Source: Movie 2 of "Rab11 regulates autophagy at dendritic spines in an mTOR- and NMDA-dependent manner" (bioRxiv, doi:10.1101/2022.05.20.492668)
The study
The authors use cultured rat embryonic hippocampal neurons, about three weeks in culture (day 21-25), with mature dendritic spines. They ask how Rab11, a small GTPase associated with recycling endosomes, relates to autophagy at spines, and test inhibition of mTOR kinase and NMDA stimulation.

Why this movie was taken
It belongs to the Rab11 live-imaging assay and is labelled 'not treated' (no mTOR inhibitor). The living neuron was transfected with GFP-Rab11a and with RFP to show cell shape, and was imaged the next day on a spinning-disc confocal microscope. Only the GFP-Rab11a channel is shown, as a single panel in inverted grey: darker means more GFP-Rab11a. Fixed magenta arrowheads mark dendritic spines chosen by the authors as examples. The methods give 300 ms per frame; the printed clock runs from 0 to 59 s. Printed scale bar 20 µm.

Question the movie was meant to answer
How does GFP-Rab11a behave in and around the dendritic spines of an untreated neuron over one minute?

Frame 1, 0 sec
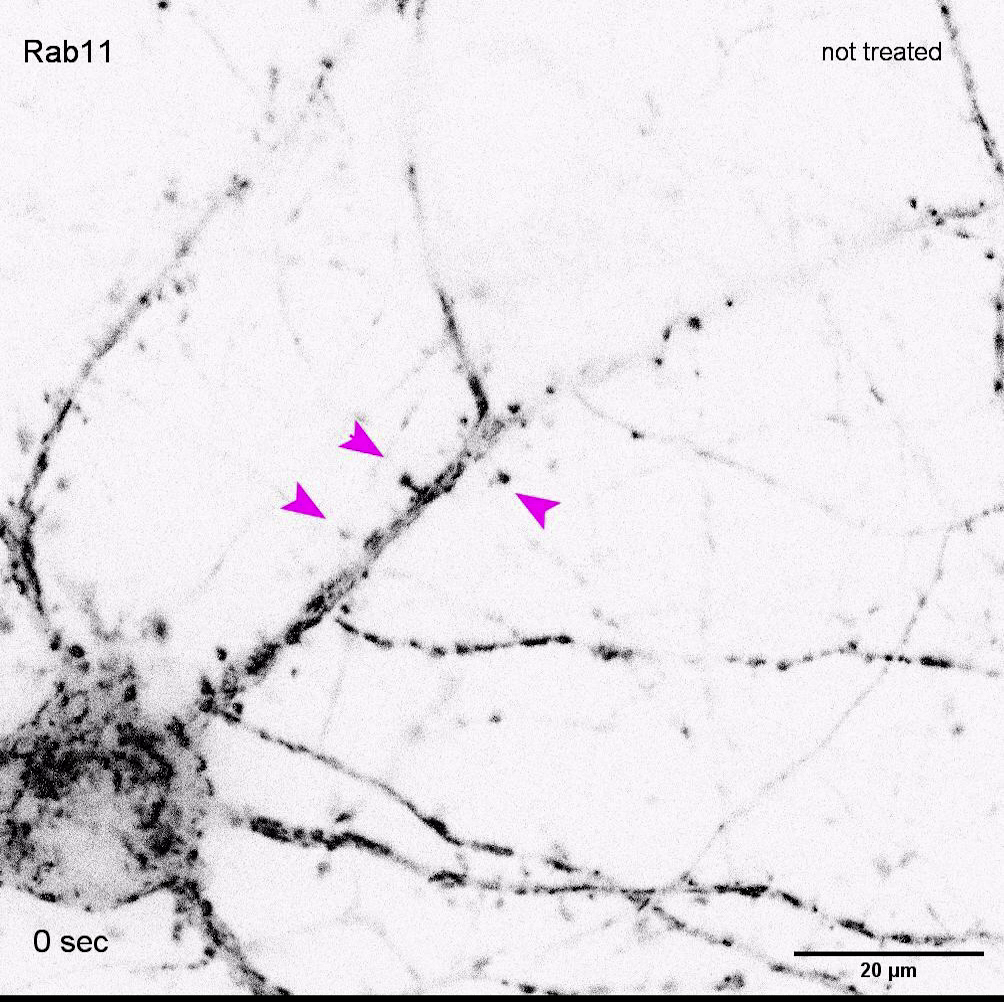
This hippocampal neuron sorts membrane proteins through recycling endosomes, compartments that carry Rab11. In its GTP-bound form, Rab11 recruits motor adaptors and tethers that send cargo back to the plasma membrane. In other work on hippocampal neurons, these endosomes ride microtubules along dendrites, and some enter spines, mostly on actin and myosin V, where they supply AMPA receptors and membrane to the synapse. Rab11 membranes have also been linked to autophagosome formation, which mTOR restrains. With no mTOR inhibitor here, the movie gives the baseline: do Rab11 carriers stay in spines, or come and go within a minute?

At the start, the neuron holds GFP-Rab11a mostly on membranes. The soma has a dense perinuclear network of puncta and tubules around a paler nucleus, consistent with a recycling compartment. The dendrites carry elongated, patchy stretches of Rab11, probably tubules and clustered vesicles too close to resolve. The marked spines differ: one has a strong head joined to the shaft by a labelled neck, the one across the dendrite holds a compact spot with little signal linking it to the shaft, and the one nearer the soma is faint. Spines are therefore unequally loaded, but a single frame cannot separate resident endosomes from passing ones.

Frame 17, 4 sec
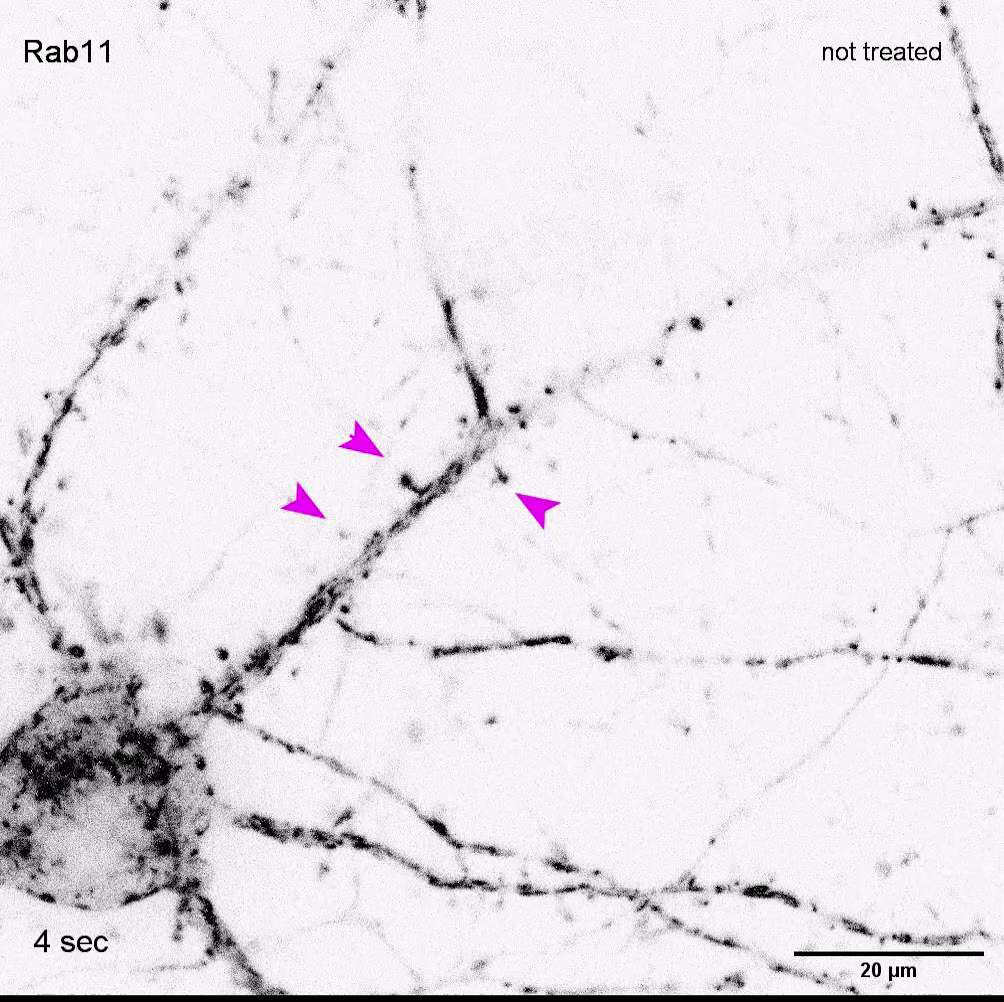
Rab11 membranes in the dendritic shaft are redistributing within seconds, while the marked spines mostly keep their load. Along the thick dendrite, dense stretches thin out and re-form elsewhere, and in the thin side branch beneath it separate patches become a nearly continuous streak. Such lengthwise rearrangement probably reflects tubules and vesicles carried by kinesin and dynein on microtubules, although crowding prevents me from following single carriers or assigning a net direction. The perinuclear network also reshuffles.

The strong spine keeps its head and neck signal even as the shaft at its base becomes less dense, so its Rab11 is not simply glare from the shaft. In the spine across the dendrite, the round spot elongates from about 1 s, and by 2 s it reaches from the head into the neck. The RFP fill of this spine (companion movie of the same cell) stays nearly steady, so an endosome is probably stretching toward the shaft; it has not left. The third spine remains faint.

A side spine on the lower dendrite near the soma also holds a dark spot, whose label briefly stretches to the shaft at about 1 s.

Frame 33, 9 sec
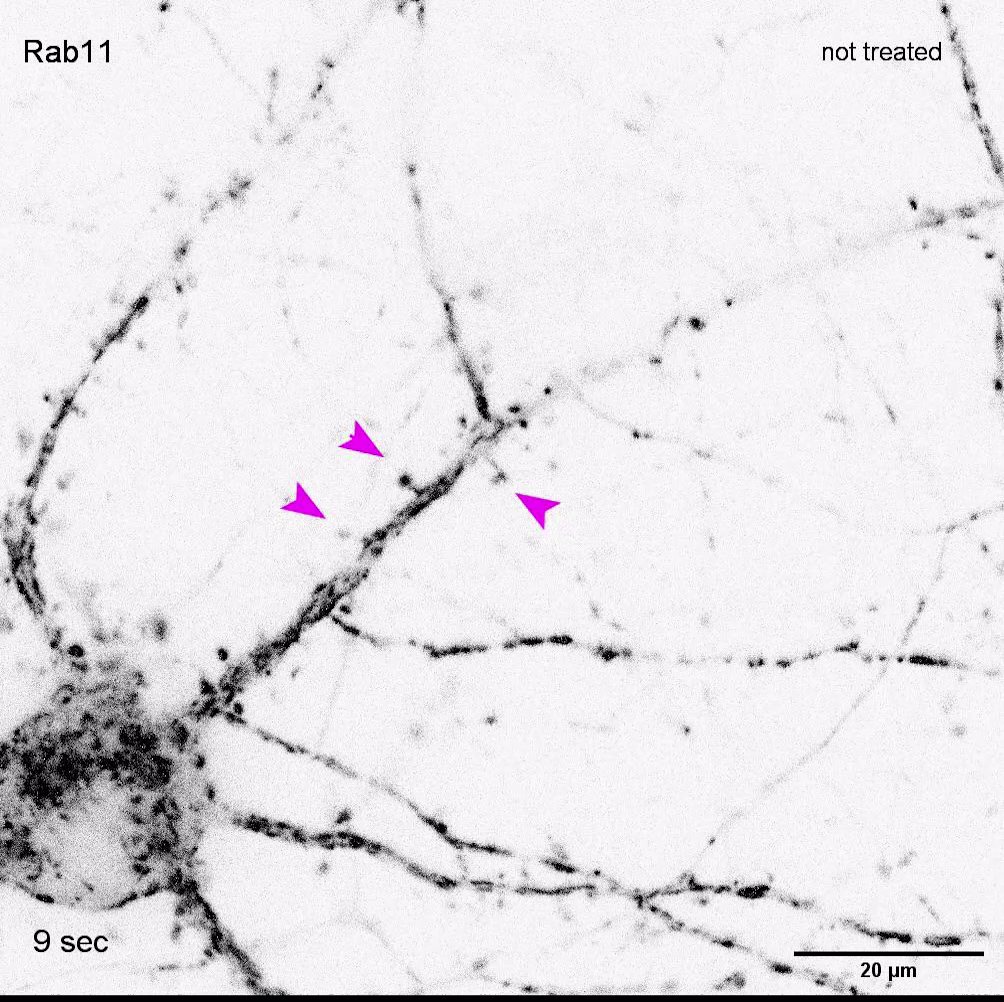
The spine across the dendrite loses much of its Rab11 membrane. Its elongated endosome shifts from head into neck, and between about 8 and 9 s the dark label vanishes, taking roughly a quarter of the spine's signal and leaving a dim remnant with a faint thread toward the shaft. The RFP fill of this spine (companion movie) changes little, so departure of a carrier into the shaft explains the loss better than a focus change, although I cannot follow it past the neck.

The strong spine keeps its compact head signal while its neck label falls by about half at 7-9 s, as expected if the head holds a retained endosome. The third spine stays faint, with no clear entry. In the side spine of the lower dendrite the spot persists.

Rab11 carriers keep moving through the shafts, while many compact puncta at the dendrite edges hold their positions. The streak at the base of the upper branch becomes narrower, and a thin strand now runs from it through the branch point, perhaps membrane moving between branch and shaft. In the thin side branch, the nearly continuous streak breaks, so that joining was transient.

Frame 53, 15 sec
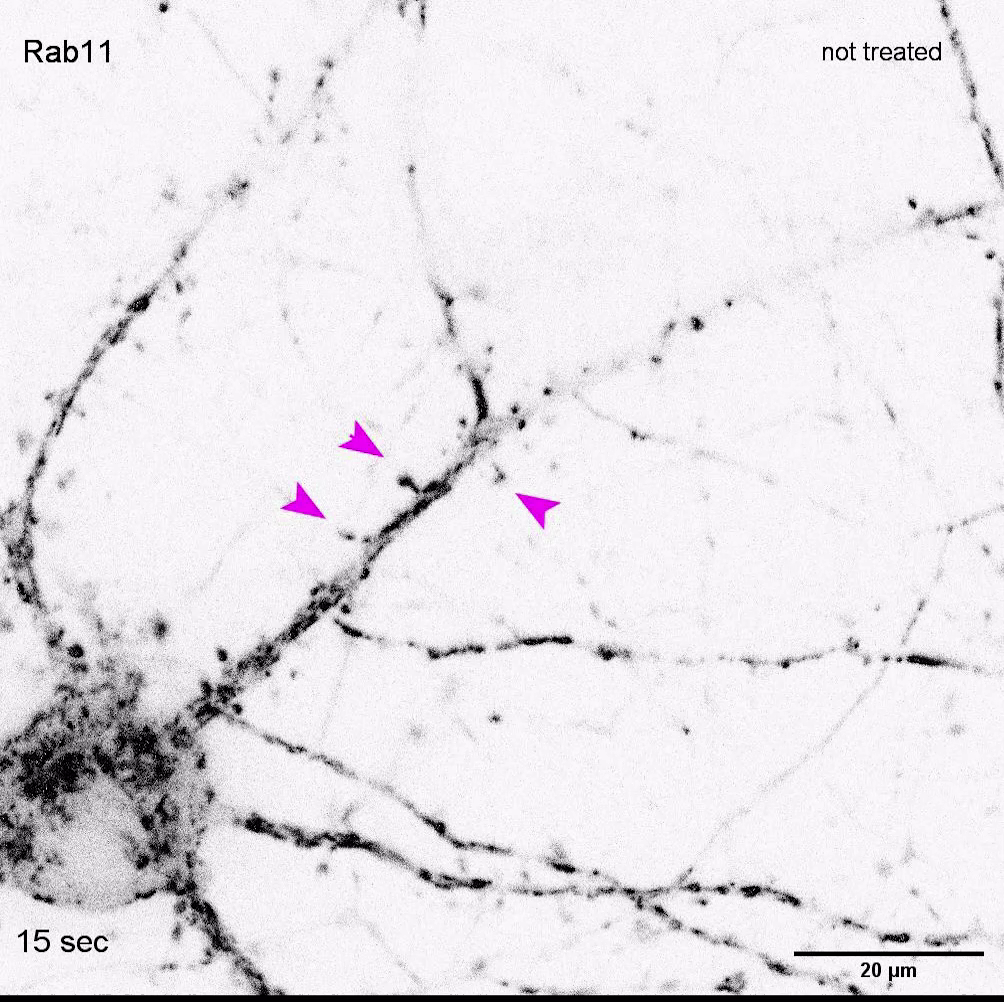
Rab11 membrane enters the marked spine nearest the soma. A thin streak leaves a dense patch in the shaft at about 13 s, advances up the neck, and by 14-15 s lies as a separate dark rod at the edge of the head, roughly 2 µm from the shaft. The spine's Rab11 signal doubles while its RFP fill (companion movie) shows no matching rise, so a tubule or small endosome moved in. A speed near 1 µm/s suits motor transport. In other work recycling endosomes enter spines on myosin V, while some cargoes ride microtubules that briefly invade spines (PMC5411814); this movie cannot tell which.

The side spine on the lower dendrite does the opposite. Its dark spot fades between about 13 and 15 s, losing some two thirds of its Rab11 label, although the RFP fill shows the head still there. A carrier probably left it.

The strong spine keeps its head label while its neck refills, so a retained endosome seems to coexist with changing membrane in the neck. The spine across the dendrite keeps a small spot and a weak thread.

In the upper branch, Rab11 stays dense just above the branch point.

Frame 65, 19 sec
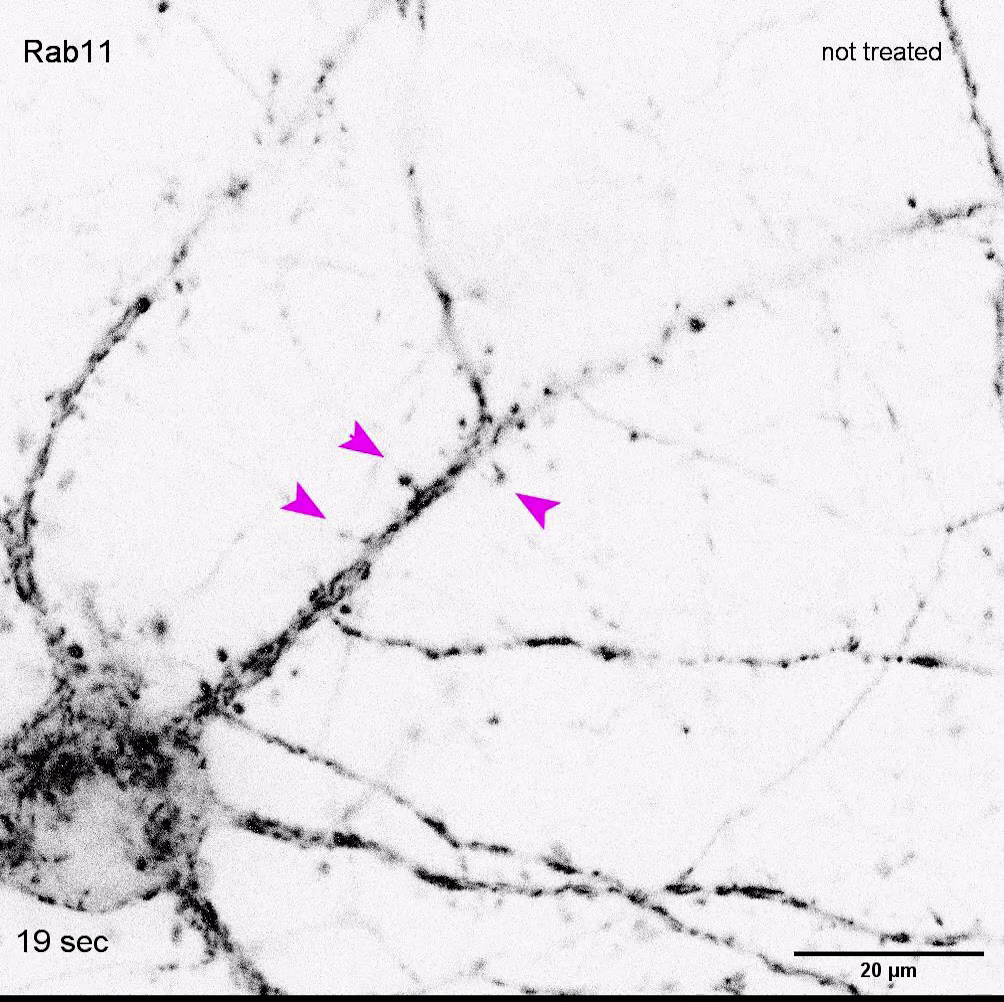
The Rab11 membrane in the marked spine nearest the soma proves short-lived. At about 16 s it forms a nearly continuous thread from the head edge to the shaft, and by 17 s the spine is back to its earlier faint level. The thread reaches back to the shaft just before it vanishes and RFP in the spine shows no matching dip, so a tubule probably extended, stayed about 2-3 s and slipped back without being captured.

The side spine on the lower dendrite stays nearly empty, with only small dots near its neck. Two spines have therefore lost mobile membrane within a few seconds.

The strong spine keeps a compact head spot while its neck label fades again at about 19 s, so its endosome looks retained even as the neck membrane turns over. The spine across the dendrite also holds its small remnant.

In the upper branch, the dense streak above the branch point breaks up from about 17 s and weakens, and label strengthens farther up the branch at about 18 s. Some carriers may be moving outward, though I cannot track one continuously.

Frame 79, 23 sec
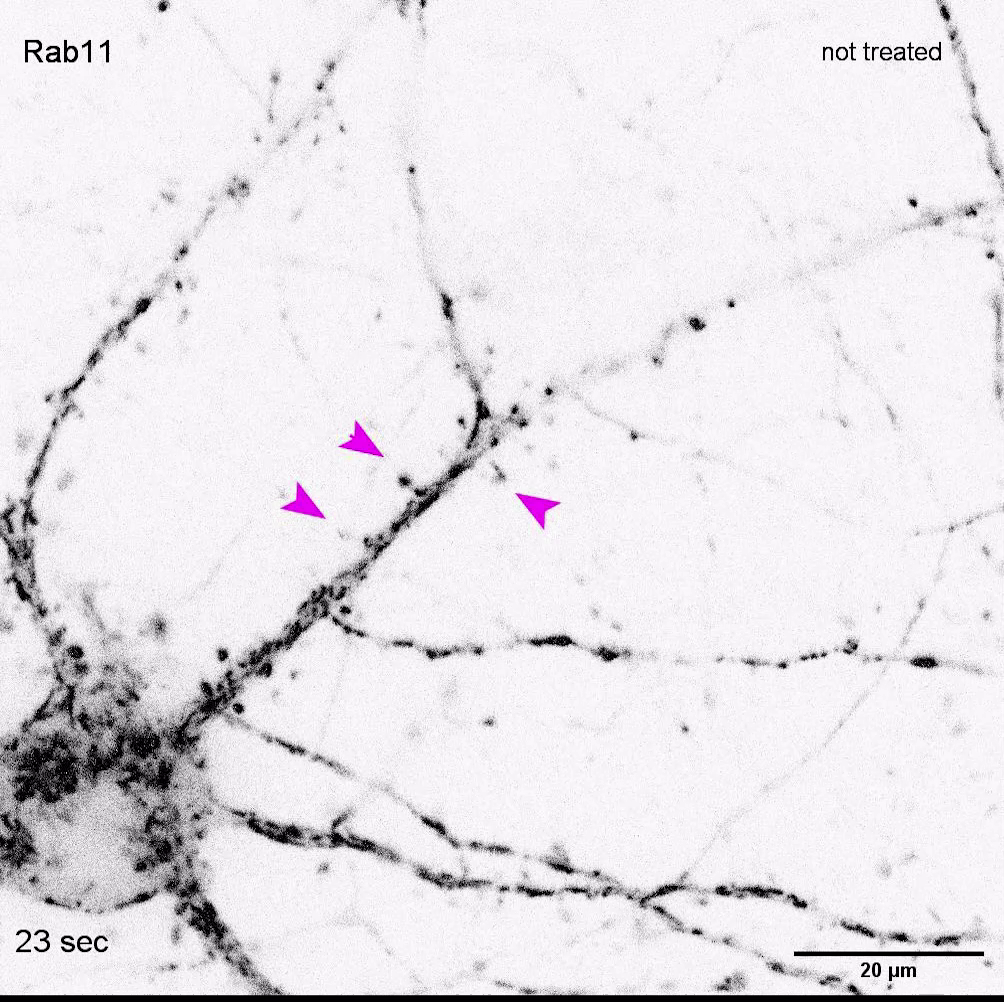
Rab11 membrane returns to the side spine on the lower dendrite. A dark streak appears in it at about 20 s, with no label building up in the neck beforehand, and by 23 s it is joined to the shaft. This spine held a similar spot until about 13 s, and its head and neck persist in the RFP fill (companion movie), so an existing spine has emptied and refilled in under ten seconds, probably with a tubule or elongated endosome. The sudden arrival fits a carrier crossing the neck between images, but I do not see the crossing. It has already outlasted the brief thread in the marked spine nearest the soma, which stays nearly empty.

In the upper branch, label builds at the branch point and by 23 s curves into the main shaft, while the streak above it stays weaker. Membrane is probably passing from branch into shaft.

The strong spine keeps its compact head spot, slightly weaker, while the dense shaft segment below it thins. The spine across the dendrite retains its small remnant, so both still behave as holders of Rab11 membrane beside a moving shaft pool.

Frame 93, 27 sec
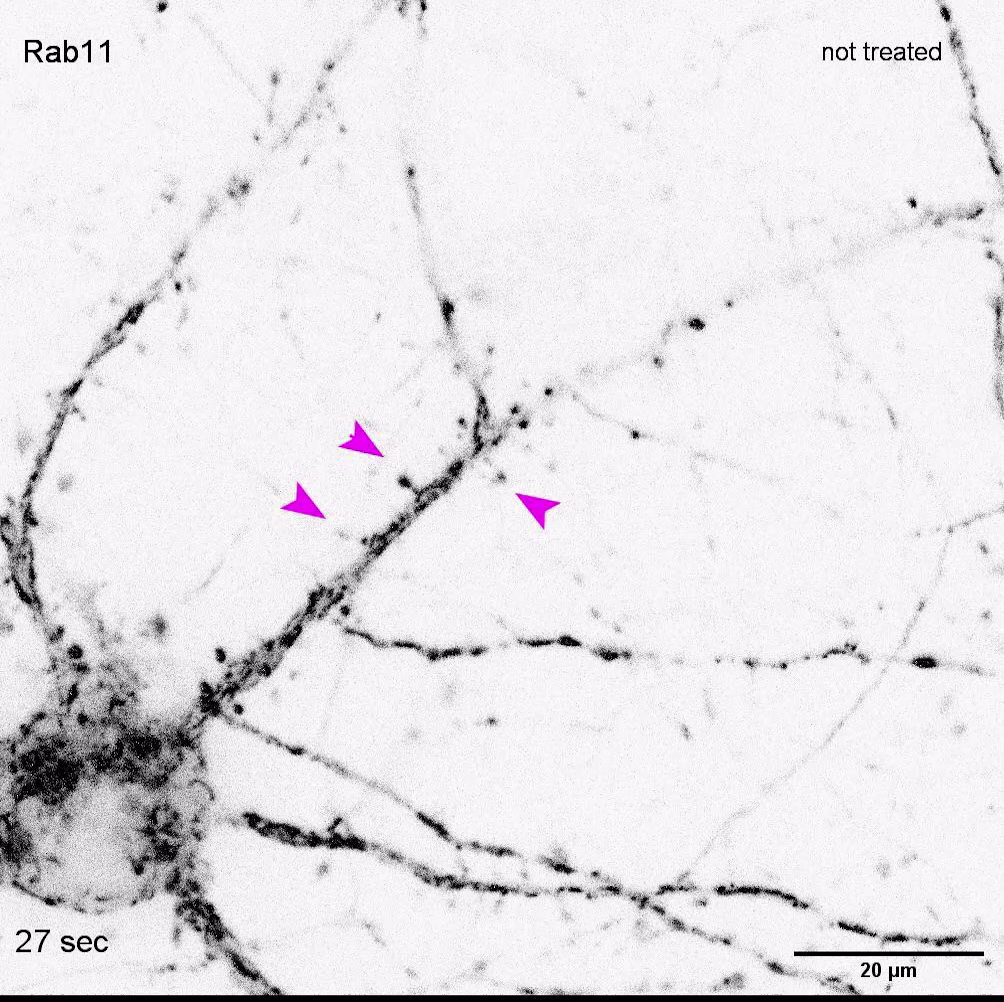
Rab11 membrane keeps turning over in the shafts while the spine-associated spots outlast it. In the upper branch, the dense streak that curved into the main shaft at 23 s loosens into thinner strands by 27 s, with separate dense patches in the shaft just below. This fits carriers dispersing or passing into the shaft, though none can be followed across.

The strong spine still holds its dark head spot and a neck link, and the spine across the dendrite loses its thread and keeps a small compact spot. The marked spine nearest the soma stays almost empty, so its earlier thread has not been followed by a lasting endosome, although a round spot sits in the shaft at its base.

In the side spine of the lower dendrite, the streak alternates between a compact spot and a thin link to the shaft, and by 27 s it is a short dark streak angled toward the shaft again, so the returned membrane stays there. Label thins in the adjoining shaft toward the soma. Fine curved tubules become visible at the adjacent soma edge, perhaps extending from the recycling compartment, although a small focus shift could also reveal them.

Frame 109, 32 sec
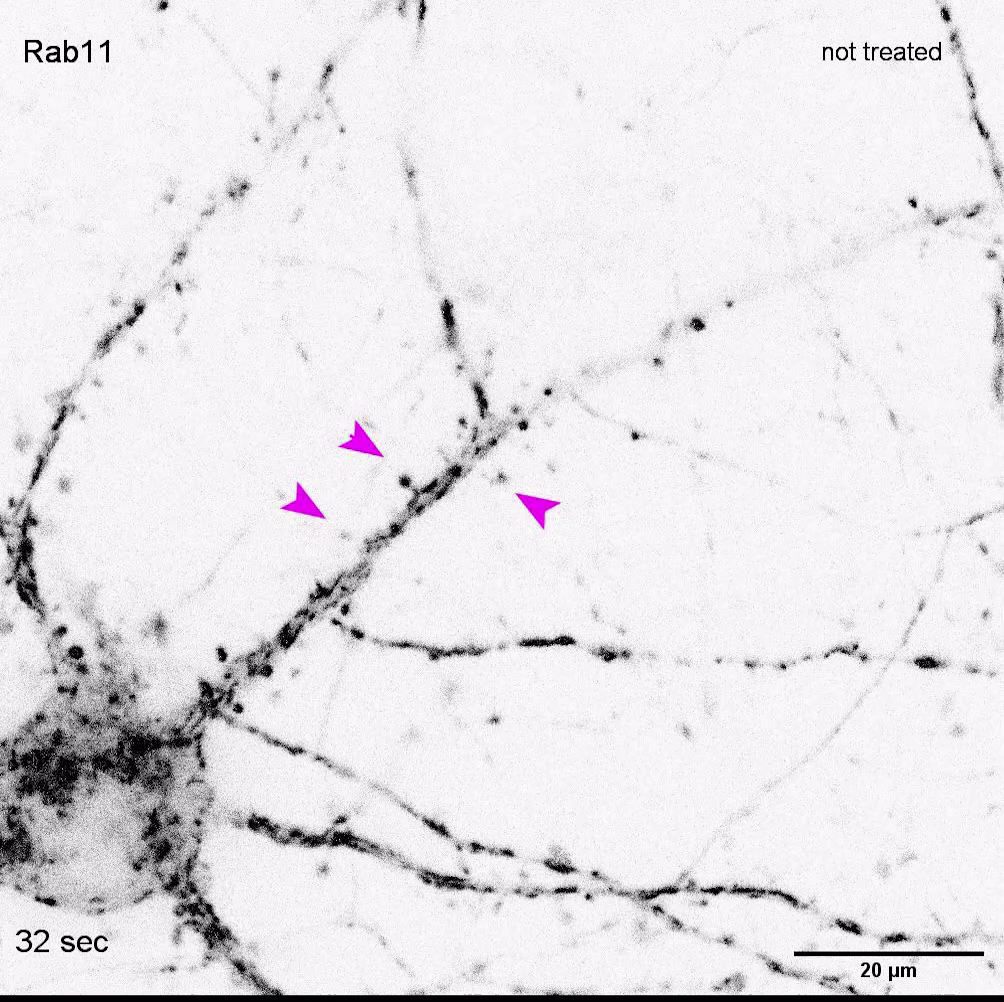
Rab11 membrane gathers again in the upper branch, where the label curving through the branch point thins by 32 s. A dense streak now sits just above it, and a compact patch farther up has lengthened along the branch. This repeated gathering and dispersal fits carriers that pause, cluster and reverse on microtubules, though I cannot tell whether the same membrane moved back.

In the soma, the recycling network now reaches the base of the main dendrite as a denser strand, and beaded label lines the neighbouring cell edge. The tubules seen there earlier may be extending or breaking into vesicles beneath the membrane, but this does not show fusion.

The strong spine keeps its round head spot and the spine across the dendrite its small remnant, while the shaft beside them rearranges. The marked spine nearest the soma stays nearly empty. In the side spine of the lower dendrite the spot is smaller and dimmer at about 31 s but still present and darker again by 32 s, so the spine has kept its returned membrane for about 12 s.

